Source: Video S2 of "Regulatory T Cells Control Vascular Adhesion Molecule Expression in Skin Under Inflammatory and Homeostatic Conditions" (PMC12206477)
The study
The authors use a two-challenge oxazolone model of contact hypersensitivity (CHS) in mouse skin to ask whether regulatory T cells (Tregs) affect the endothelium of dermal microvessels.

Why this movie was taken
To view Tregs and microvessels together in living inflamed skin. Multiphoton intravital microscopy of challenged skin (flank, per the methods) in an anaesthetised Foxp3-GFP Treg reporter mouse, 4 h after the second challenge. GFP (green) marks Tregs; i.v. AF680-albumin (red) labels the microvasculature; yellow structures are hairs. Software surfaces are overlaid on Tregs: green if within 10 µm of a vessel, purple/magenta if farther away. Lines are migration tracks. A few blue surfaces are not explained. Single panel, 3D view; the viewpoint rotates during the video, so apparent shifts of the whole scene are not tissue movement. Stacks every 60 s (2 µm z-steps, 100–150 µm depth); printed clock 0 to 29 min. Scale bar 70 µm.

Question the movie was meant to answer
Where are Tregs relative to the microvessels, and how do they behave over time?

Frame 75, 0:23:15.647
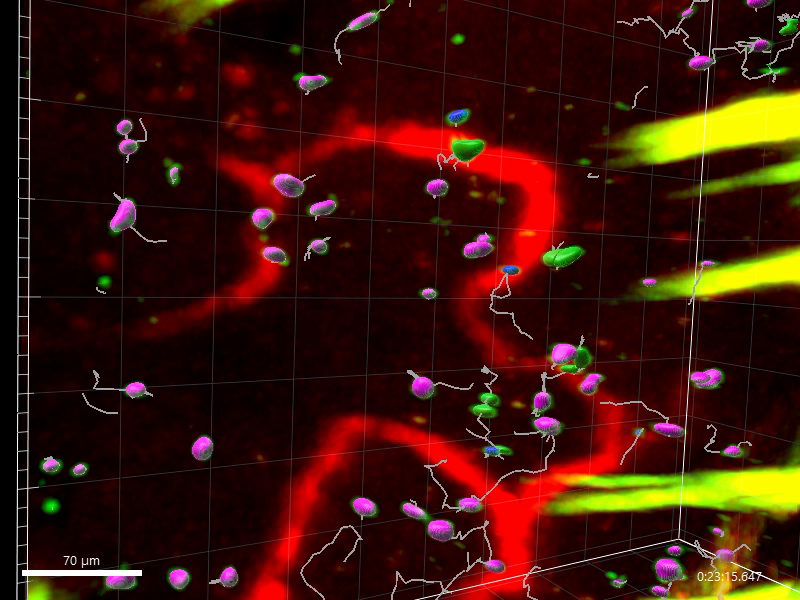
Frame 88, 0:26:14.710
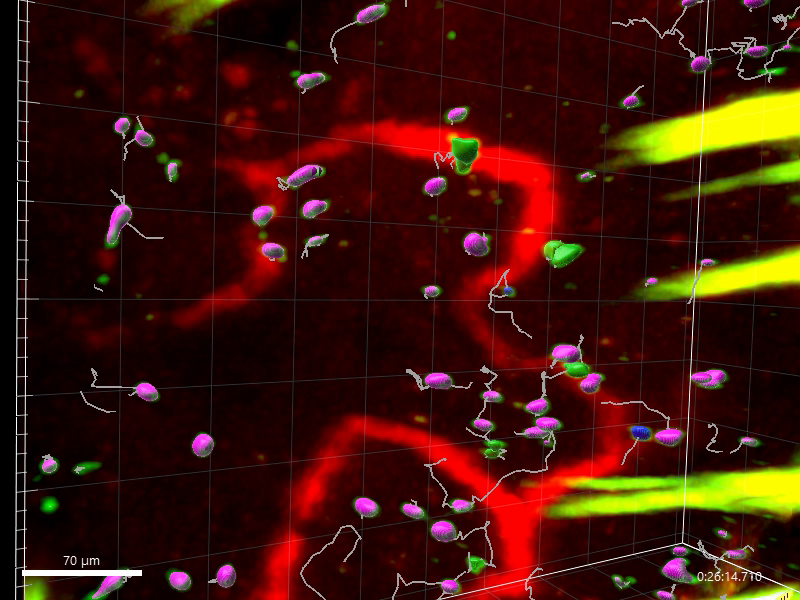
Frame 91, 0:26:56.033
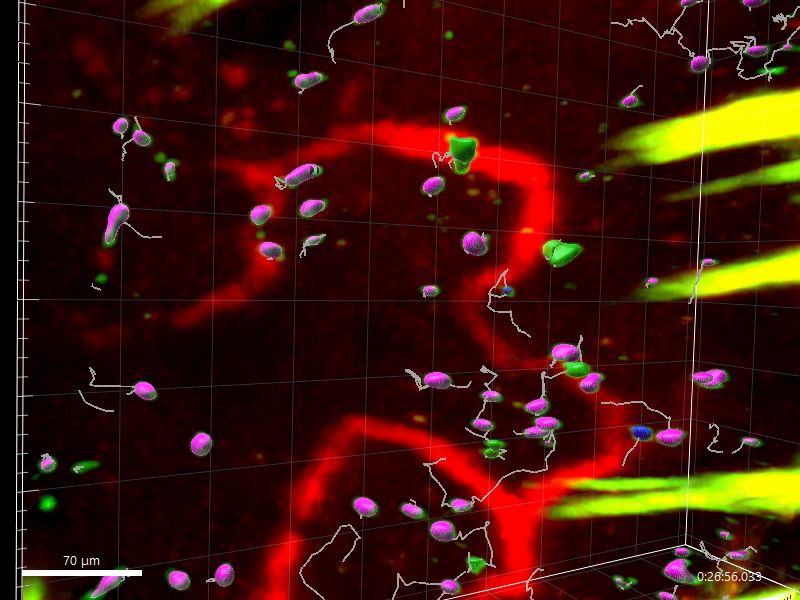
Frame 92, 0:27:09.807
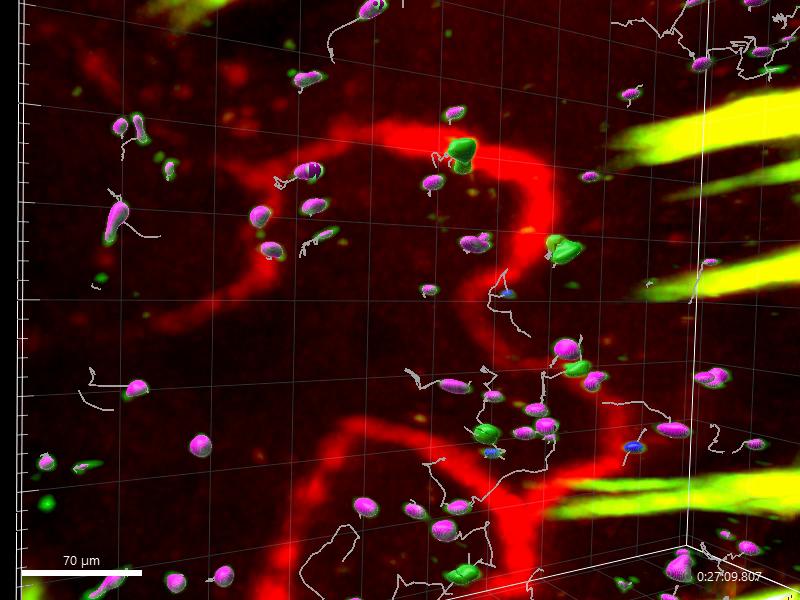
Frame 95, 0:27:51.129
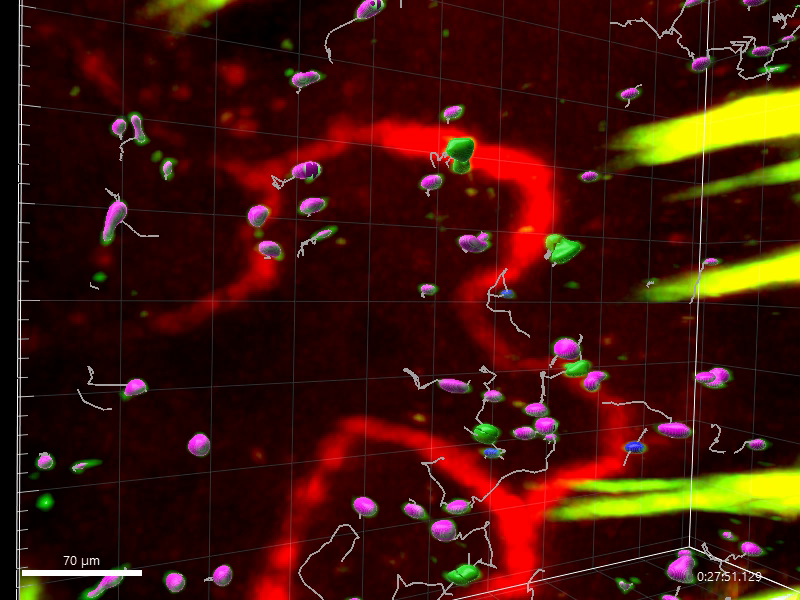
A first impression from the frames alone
A second Treg emerges beside the parked Treg and crawls almost straight toward the vessel. Seen: a small, dim GFP body becomes a surface beside the parked Treg at about frame 74, enlarges by frame 88, then moves roughly 20–25 µm in this view along a nearly straight track, ending beside the lower vessel. Unsegmented faint GFP is visible near this spot in some earlier frames. Inference: the cell rose from another depth or was below the detection threshold, met the parked Treg, then headed for the vessel. If true in 3D, it is among the clearest late approaches to a vessel and could reflect a vessel-derived cue or handoff between Tregs at a shared site.

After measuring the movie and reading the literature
Treg rises, crosses above vessels, shows no homing
One dim regulatory T cell brightens and crawls about 30 µm in three to four minutes, but a depth reconstruction suggests it crosses above a vessel junction, swapping one nearby vessel for another rather than ending closer to vessels overall.

Limits first. This is one cell in one recording; Video S1 is the same recording, not a replicate. Without raw z-stacks or an approach-angle null, a vessel cue can be neither shown nor excluded.

The cell is real. Video S1 shows the GFP body without surfaces. Over the last seven one-minute stacks it grows from about 82 to 312 pixels, while field-wide GFP rises only about 4%. The parked neighbour is steady at first and grows modestly later. A dim body is detectable in most stacks from frame 38 and shifts towards the track's start. It is probably the same cell below the surface threshold, which would make "emerges" a detection effect.

The rotating view allows a depth test. The full track is drawn throughout, and the box grid fixes the camera to 0.68 pixels. A held-out third view predicts the track within 3 pixels. The cell climbs from z 88 to 97 and then 103 µm towards the viewer, so the reader's guess that it rose from another depth is supported. From apex to end it covers about 31 µm in three to four minutes.

The approach is only partly supported. Distance to the nearest vessel centreline goes from 11 µm at the start to 17 at the apex, 13 mid-track and 20 at the end; an end nearer than the start is unlikely (0.01), while end against apex is undecided (0.22). Yet distance to the lower vessel alone does fall, from 29-31 to about 22 µm. So the cell leaves the right branch, passes above the junction and nears the lower vessel, probably without reaching the 10 µm zone (probability of being within it 0.07-0.43). Vessel depth is the weak point: landmarks disagree by up to 16 µm, vessels are smeared in z in Figure 5C, and only one of two positive controls worked.

Handoff is untested. The bodies fuse in projection and contact is not excluded, but nothing measures a signal. A run this long is rare in the field, but all 4 of 448 comparably long segments were also straight, so straightness is no evidence of a cue.

The source paper reports fast Tregs migrating beside vessels; earlier work shows Tregs moving through dermal clusters and often non-directional T-cell migration. Verdict: most likely an ordinary fast Treg rising and crossing above vessels. A directed approach to the lower vessel (about 15%) remains possible.

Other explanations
1. Directed approach to the lower vessel (about 15%): for, distance to that vessel falls from 29-31 to 18-24 µm and the run is straight; against, nearest-vessel distance rises, the cell climbs above the vessels, and it is one cell with no angle test.
2. Handoff or signal from the parked Treg (about 3%): for, the bodies fuse in projection in frames 80-91 and centres are about 16 µm apart at the apex (inferred), so contact is not excluded; against, no contact readout, one event.
3. Division or budding of the parked Treg (about 3%): against, a separate dim body exists at frame 74 while the parked cell's area is steady.
4. Focus, threshold, drift or rotation artefact for the motion (about 4%): against, raw GFP grows without surfaces, field-wide GFP changes by about 4%, and the neighbour stays put. Thresholding does explain the late surface onset.
5. Treg leaving or squeezing past the faint branch (about 5%): see novel case.

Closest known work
Nearest: PMC12206477 (source, opened): same recording, fast Treg migration beside vessels as a population; it does not describe this event or test direction. PMC8143438 (opened, passages): Foxp3-GFP Tregs in inflamed flank skin migrate into, within and out of clusters around hair follicles; same cell and tissue, different landmark. PMC7393769 (opened, passages): dermal Th1 cells migrate along fibronectin fibres; notes T-cell interstitial migration is often non-directional; measures 3D vessel distance; different cell type. PMC9672103 (abstract only): neutrophils directed to perivascular mast cells. Left as new: only the depth reconstruction of this one track, not a new biological behaviour.

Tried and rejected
Affine self-calibration: implausible depth tilt (z -130 to +126), replaced by grid calibration. Within-stack parallax of the dim body gave z about 80-92 in frames 41-69 against 101-109 for the parked cell, suggesting deeper origin, but positions jump up to about 20 µm between stacks, and frames 70-73 gave 94, so it is not used as a track. Automatic landmarks slid along some lines. First distance run used vessel depths that a later check showed might be too deep; widened in a check. My earlier draft called the approach refuted; the lower-vessel-only distance goes against that, so the claim is narrowed. Crude linking of all GFP bodies: 4 of 448 three-step segments had net >=15 µm, all 4 straight (>=0.89), from 2 linked tracks; so this run is unusually long for the field, but straightness does not single it out. Four segments is too few for a real null. Approach-angle randomisation was not run: one short track has no power.

